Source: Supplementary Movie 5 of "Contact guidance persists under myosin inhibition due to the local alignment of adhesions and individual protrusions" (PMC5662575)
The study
The authors film cultured human cells on fibrous materials, either flat scaffolds of electrospun polycaprolactone (PCL) fibers or 3D collagen gels, to ask how fiber layout relates to cell shape and protrusion, with and without non-muscle myosin II activity.

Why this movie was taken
Other experiments used aligned fibers; this one uses a scaffold with randomly oriented fibers. An HT-1080 human fibrosarcoma cell, seeded on a fibronectin-coated PCL scaffold, is filmed during spreading in 50 µM blebbistatin, a myosin II inhibitor. Magenta is the membrane dye DiI (the cell); green is confocal reflectance from the PCL fibers (about 700 nm in diameter). Single panel; each frame is a maximum projection of a confocal z-stack, so depth is flattened. Imaging began roughly 5 to 25 min after attachment. There are 15 frames; the frame interval is not known here and no clock or scale bar is visible in the two frames seen. Stated pixel sizes of 0.08 to 0.10 µm suggest a field about 35 to 44 µm wide, if not rescaled.

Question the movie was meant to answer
With myosin II inhibited, where does the cell extend and withdraw its edges relative to the fibers and the gaps between them, and how does its overall shape change?

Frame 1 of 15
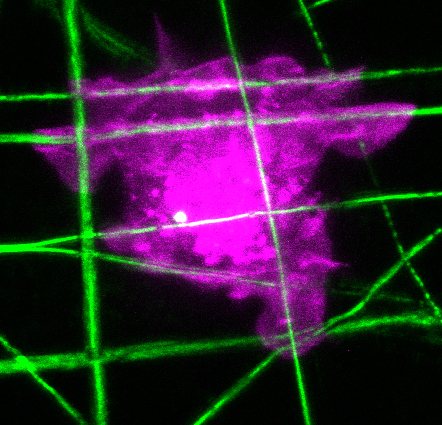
This HT-1080 cell is spreading over a net of fibronectin-coated fibers, where integrins can grip only the fibers and the gaps offer nothing to hold. Normally, growing actin networks push thin sheets and spikes outward, integrin adhesions hold whatever reaches matrix, and myosin II pulls on the actin, strengthening adhesions, tensing the cortex and drawing back poorly anchored edges. Blebbistatin removes most of that pull, so the movie asks where actin-driven protrusion goes, and which edges still withdraw, when contraction is weak.

The cell is already well spread and multipolar, reaching several fibers in different directions. DiI is densest in the center, probably the thick cell body with its nucleus and internalized dye, and thins into broad peripheral sheets. The farthest extensions follow fibers: one lobe runs along a fiber with its rounded margin hanging into the gap, another wraps a fiber junction, and a web fills the corner where two fibers cross. Membrane also spans the gaps between neighboring fibers, while some edges curve inward between anchored points. Two thin spikes point into open space, so protrusion does not strictly require a fiber at its tip, although a fiber outside the imaged depth could be missed. One frame cannot show which edges are advancing or withdrawing.

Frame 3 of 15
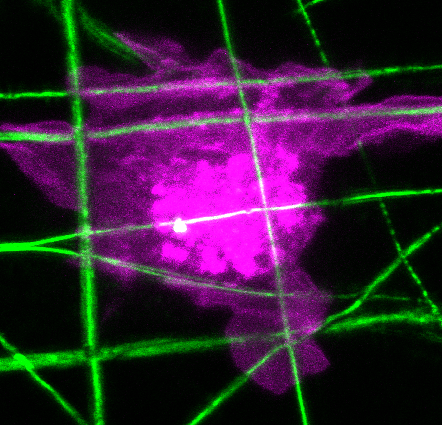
The cell keeps spreading on several fronts, so actin-driven protrusion continues with myosin II inhibited. Two opposite lobes run quickly along one long fiber to the edges of the field, which hide how much farther they go. Fibers do not confine the cell, though: the web beside the left-hand fiber widens and fills the former hole, and the lobe at the lower junction fans into the surrounding gaps as a thin sheet, its front moving nearly as far per frame as the visible part of the fiber-guided advance. Probably, fiber-bound adhesions anchor sheets whose actin networks keep growing beyond them.

The upper spike swings over and broadens beside a blurred fiber, as if probing led to contact, though the flattened depth leaves contact unproven. Withdrawal is local: the small side spike disappears and the unsupported margin above the lower lobe curves inward. Low anchorage, membrane tension or residual myosin activity could explain this. A slack fiber beneath the body bows away from the dense center by roughly 1 µm, mostly in the first interval, while other fibers barely move. The cell therefore exerts force on it, whether by pushing or by traction.

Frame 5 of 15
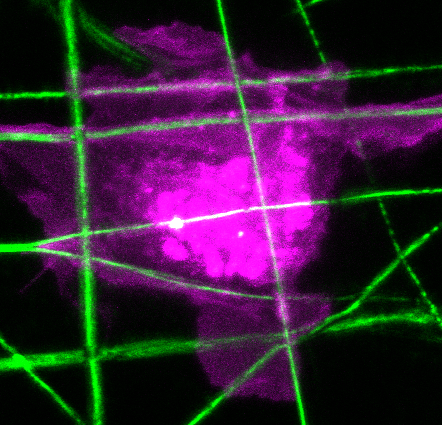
With myosin II inhibited, the cell still extends and withdraws edges at once, so protrusion is being redistributed as well as added. The upper spike first rounds into a small lobe, then becomes a broad ruffled sheet across the gap between the blurred fiber and the steep fiber. Beyond the left-hand fiber, the web advances to the fork where two fibers meet, and thin spikes now project past it into open space.

The lower lobe is lopsided: its left side grows along the horizontal fiber and into the gap, while its right side withdraws until the margin lies along the steep fiber. That fiber probably holds the edge through adhesions, so loss of the free sheet stops there. The pointed tip on the upper right fiber also shortens into a blunt margin bridging two fibers.

These withdrawals need not require strong contraction; actin disassembly and membrane tension could suffice. The dense center becomes patchier, perhaps as the body flattens.

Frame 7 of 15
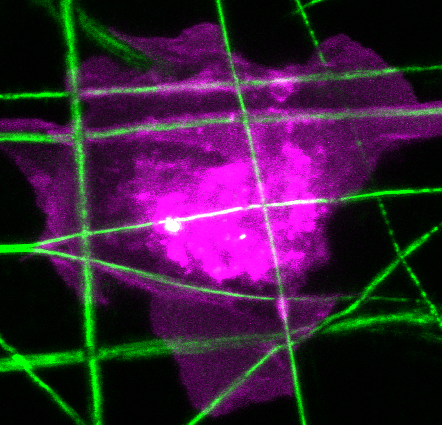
The cell now gains area mainly by advancing broad sheets through gaps bordered by fibers. At the upper right, the blunt margin that had pulled back re-extends as a smooth fan across two fibers and beyond the upper one, so that withdrawal was temporary. Its convex front crosses the gap almost as fully as it follows the fibers, which fits a branched actin network pushing along the whole edge, with fiber adhesions probably anchoring it behind. Below, a rounded lobe appears first, then membrane fills the corner between the long fiber and the one beneath it, leaving a concave edge.

The lower lobe also widens leftward, while its right margin stays near the steep fiber, supporting that fiber as an anchor. The left web loses its spikes and draws into a smoother inward arc between fibers, as membrane tension or residual contractility could produce. Overall, the cell becomes broader, with its lobes merging into wide sheets.

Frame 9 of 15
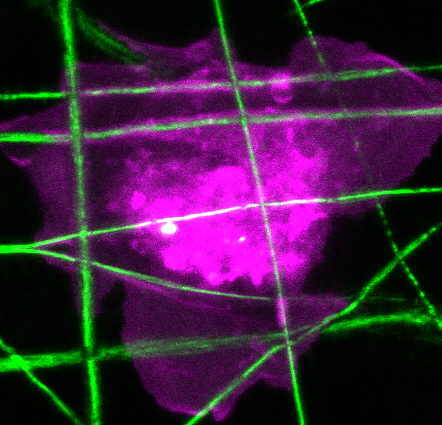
The cell keeps adding broad sheet while withdrawing edges mainly where membrane spans a gap between fibers, and its visible footprint is now about one and a half times that of the first frame. The upper right fan reaches the field edge, and its lower front fills the gap down to the long central fiber and slightly beyond it. At the opposite end, sheet also spreads outward between the paired upper fibers. The lower lobe advances steadily leftward along the horizontal fiber and rounds out into open space on both sides, so a protrusion can grow without a fiber under its whole front, probably gripping those behind it.

Two free edges pull back differently from their ends. At the top, the ruffled sheet collapses into an inward arc between the blurred fiber and the steep fiber. Below, the straight margin folds and then notches between two fibers, while membrane persists on both. This supports adhesions pinning the edge as tension or actin disassembly draws in the span. The left web briefly bulges with a ruffle-like ridge, then falls back, as poorly held protrusion would. Bright ridges on the fan's margin probably mark membrane folding back as ruffles.

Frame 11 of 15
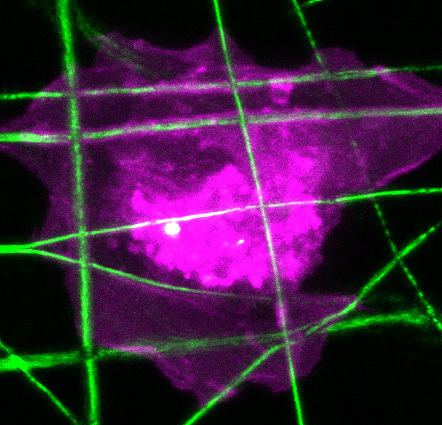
The cell now exchanges poorly held sheet for sheet in gaps framed by fibers: gains and losses nearly balance, so its visible footprint stops growing. The lower lobe and the left web merge: membrane first reaches the thick left-hand fiber, then fills the rest of the gap down to the horizontal fiber and slightly past the left-hand one. Actin growth can bridge this opening probably because adhesions on the surrounding fibers support the sheet from several sides.

Meanwhile, the lobe's rounded front below the horizontal fiber first develops a dense rim, probably a ruffle or fold, then withdraws until part of its margin lies along that fiber. Since it had extended so far, free protrusion is possible but less durable. The fan gives up about half of its sheet above the upper fiber but stays complete between the paired fibers. Its lower edge first reaches farther out, then draws inward with a dense rim.

A small sheet now crosses the lower steep fiber into open space, so that fiber was a temporary stopping place rather than a barrier. New sheet also spreads at the upper left and around the blurred fiber, keeping the cell broad and many-sided.

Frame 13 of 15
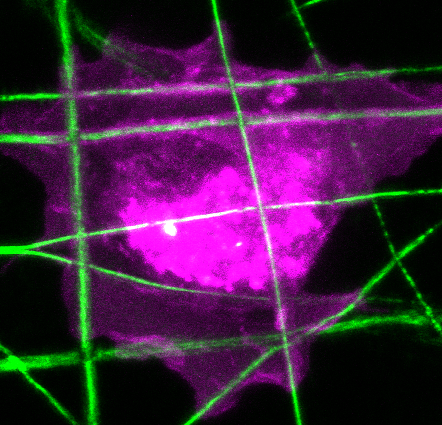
With myosin II inhibited, the cell keeps remodeling its edges rather than settling, and the fibers mainly determine where a withdrawing edge is held. The clearest case is the lower lobe: its sheet first bulges across the gap between the diagonal and steep fibers, then its middle retracts into a dense-rimmed inward arc, while its ends stay on both fibers and the diagonal-fiber end reaches farther. Adhesions probably pin those ends as membrane tension, actin disassembly or residual myosin draws in the span. The fan loses more of its already shrunken sheet above the upper fiber, leaving a point on the crossing fiber.

At the left, membrane between the two long fibers first draws back by about half, with a dense edge, then spreads again to the field edge, so a supported gap can be refilled quickly. Sheet also climbs the left-hand fiber. A DiI ring that has sat between the upper fibers since about frame 6 now turns irregular, with a thicker wall and a less distinct hollow. It could be a circular ruffle, a macropinocytic cup or a vacuole, which a flattened view cannot distinguish. The cell remains broad, with more concave margins between fiber-held points.

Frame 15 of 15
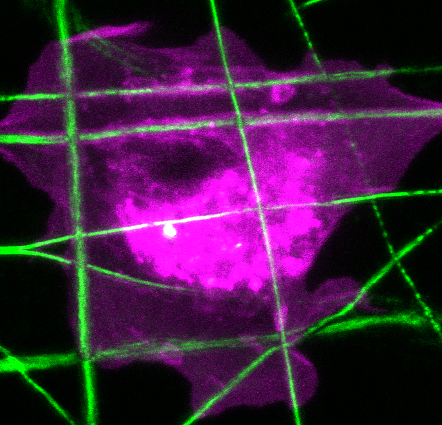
The cell ends the movie still protruding, and its retractions prove reversible: fiber-held points let it rebuild sheet across gaps it had just lost. The lower lobe's inward arc refills, first with both ends growing along their fibers, then with membrane closing the notch and rounding out past the steep fiber. A low fringe of the fan above the upper fiber also re-extends slightly, and the point on the steep fiber at the top broadens into a lobe. This supports actin growth continuing between adhesions when myosin II is inhibited.

New sheet crosses the thick left-hand fiber at the upper left, and a dense ridge appears at the top, probably a ruffle. Another small sheet grows over the slack fiber beyond the steep one. Withdrawal stays local: the far right edge between the paired fibers and the low left web pull back, while the far left end dips and then recovers. The ring nearly fills in, then shows a small off-center hollow, so it is still changing shape.

A dim oval, now as faint as thin sheet, stands out beside the dense center where DiI was dense at the start. It could be the nucleus, left visible as dye-laden organelles gather beside it, or simply a thinner region. Overall, the cell remains broad and multipolar, without one dominant axis.

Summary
This HT-1080 cell spreads by pushing actin-driven sheets outward while integrin adhesions, not imaged here, probably grip the fibronectin-coated fibers. With myosin II inhibited, it keeps advancing and withdrawing edges throughout; times are frame numbers because the interval is unknown.

At frame 1 the cell is already multipolar, with lobes along fibers, webs at crossings and two spikes in open space. By frames 3–5 it runs along one long fiber to both field edges, its upper spike gives way to a ruffled sheet, and its lower lobe fans into gaps. In frames 7–9 a broad fan fills the upper right. The visible footprint grows about 1.5- to 1.6-fold by frame 9, then stays nearly flat to frame 13 as losses match gains. By frame 11 the lower lobe and left web merge across a fiber-framed gap, while free margins pull inward. The lower sheet notches at frame 13, its ends held on fibers, then refills by frame 15 as net growth resumes. Adhesions probably pin those ends while actin disassembly, membrane tension or residual myosin withdraws the span between. Residual activity is plausible: in spreading REF52 fibroblasts some stress fibers survived 50 µM blebbistatin, and at 75 µM mature adhesions vanished, focal complexes remained and edges ruffled more (PMC3396643).

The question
The cell extends both along fibers and across gaps, most durably where fibers border the gap. The lower gap framed by fibers fills by frame 11 and stays filled, whereas sheet in open space just beyond its horizontal fiber shrinks by about two thirds between frames 9 and 13. Across the movie, about 19% of the cell's rim within roughly 0.4 µm of a fiber is lost per frame, against 33% of rim more than about 1 µm away. Withdrawals often leave inward arcs between fiber-held points, though tips along fibers sometimes retract too, and many are reversed. Overall, the cell goes from an irregular shape with separate lobes to a broad, multipolar sheet without one dominant axis.

The movie answers this partly. Frames 5, 9, 11, 13 and 15 show the pattern well, but this is one cell, flattened in depth and cropped by the field, so growth is underestimated. Without an untreated cell on the same scaffold, the behavior cannot be attributed to myosin II inhibition.

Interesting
The fibers flanking the dense body move apart. The slack one bows outward by roughly 1.5–2 µm, most of it by frame 3, and the central one bows the opposite way by about half a micrometer, mostly in frames 5–8, then partly relaxes. Separation is the reverse of what a cell drawing the two together would produce, so the body may wedge between them, or outer sheets may pull each outward. I am fairly sure of the movement, not its cause; the slack fiber's dimming late in the movie is probably a focus change. Tracking fibers in 3D during drug washout, and after detaching the cell, would test this.

A DiI ring between the upper fibers is hollow from about frame 6 to frame 12, then becomes irregular and partly filled. It could be a macropinocytic cup, circular ruffle or vacuole. Confidence in its identity is low. Fluorescent dextran uptake with unflattened stacks and an actin marker could distinguish these.

A dim oval beside the dense center darkens steadily as DiI thins there, and by frame 15 is as faint as thin sheet. It may be part of an off-center nucleus, with internalized dye gathered beside it; another blebbistatin-treated, DiI-stained cell from this study, in collagen, also has a dimmer rounded region next to its densest dye. Confidence is low to moderate, because a thin region could look similar. A live DNA stain and an endosome marker would test it, with and without blebbistatin.

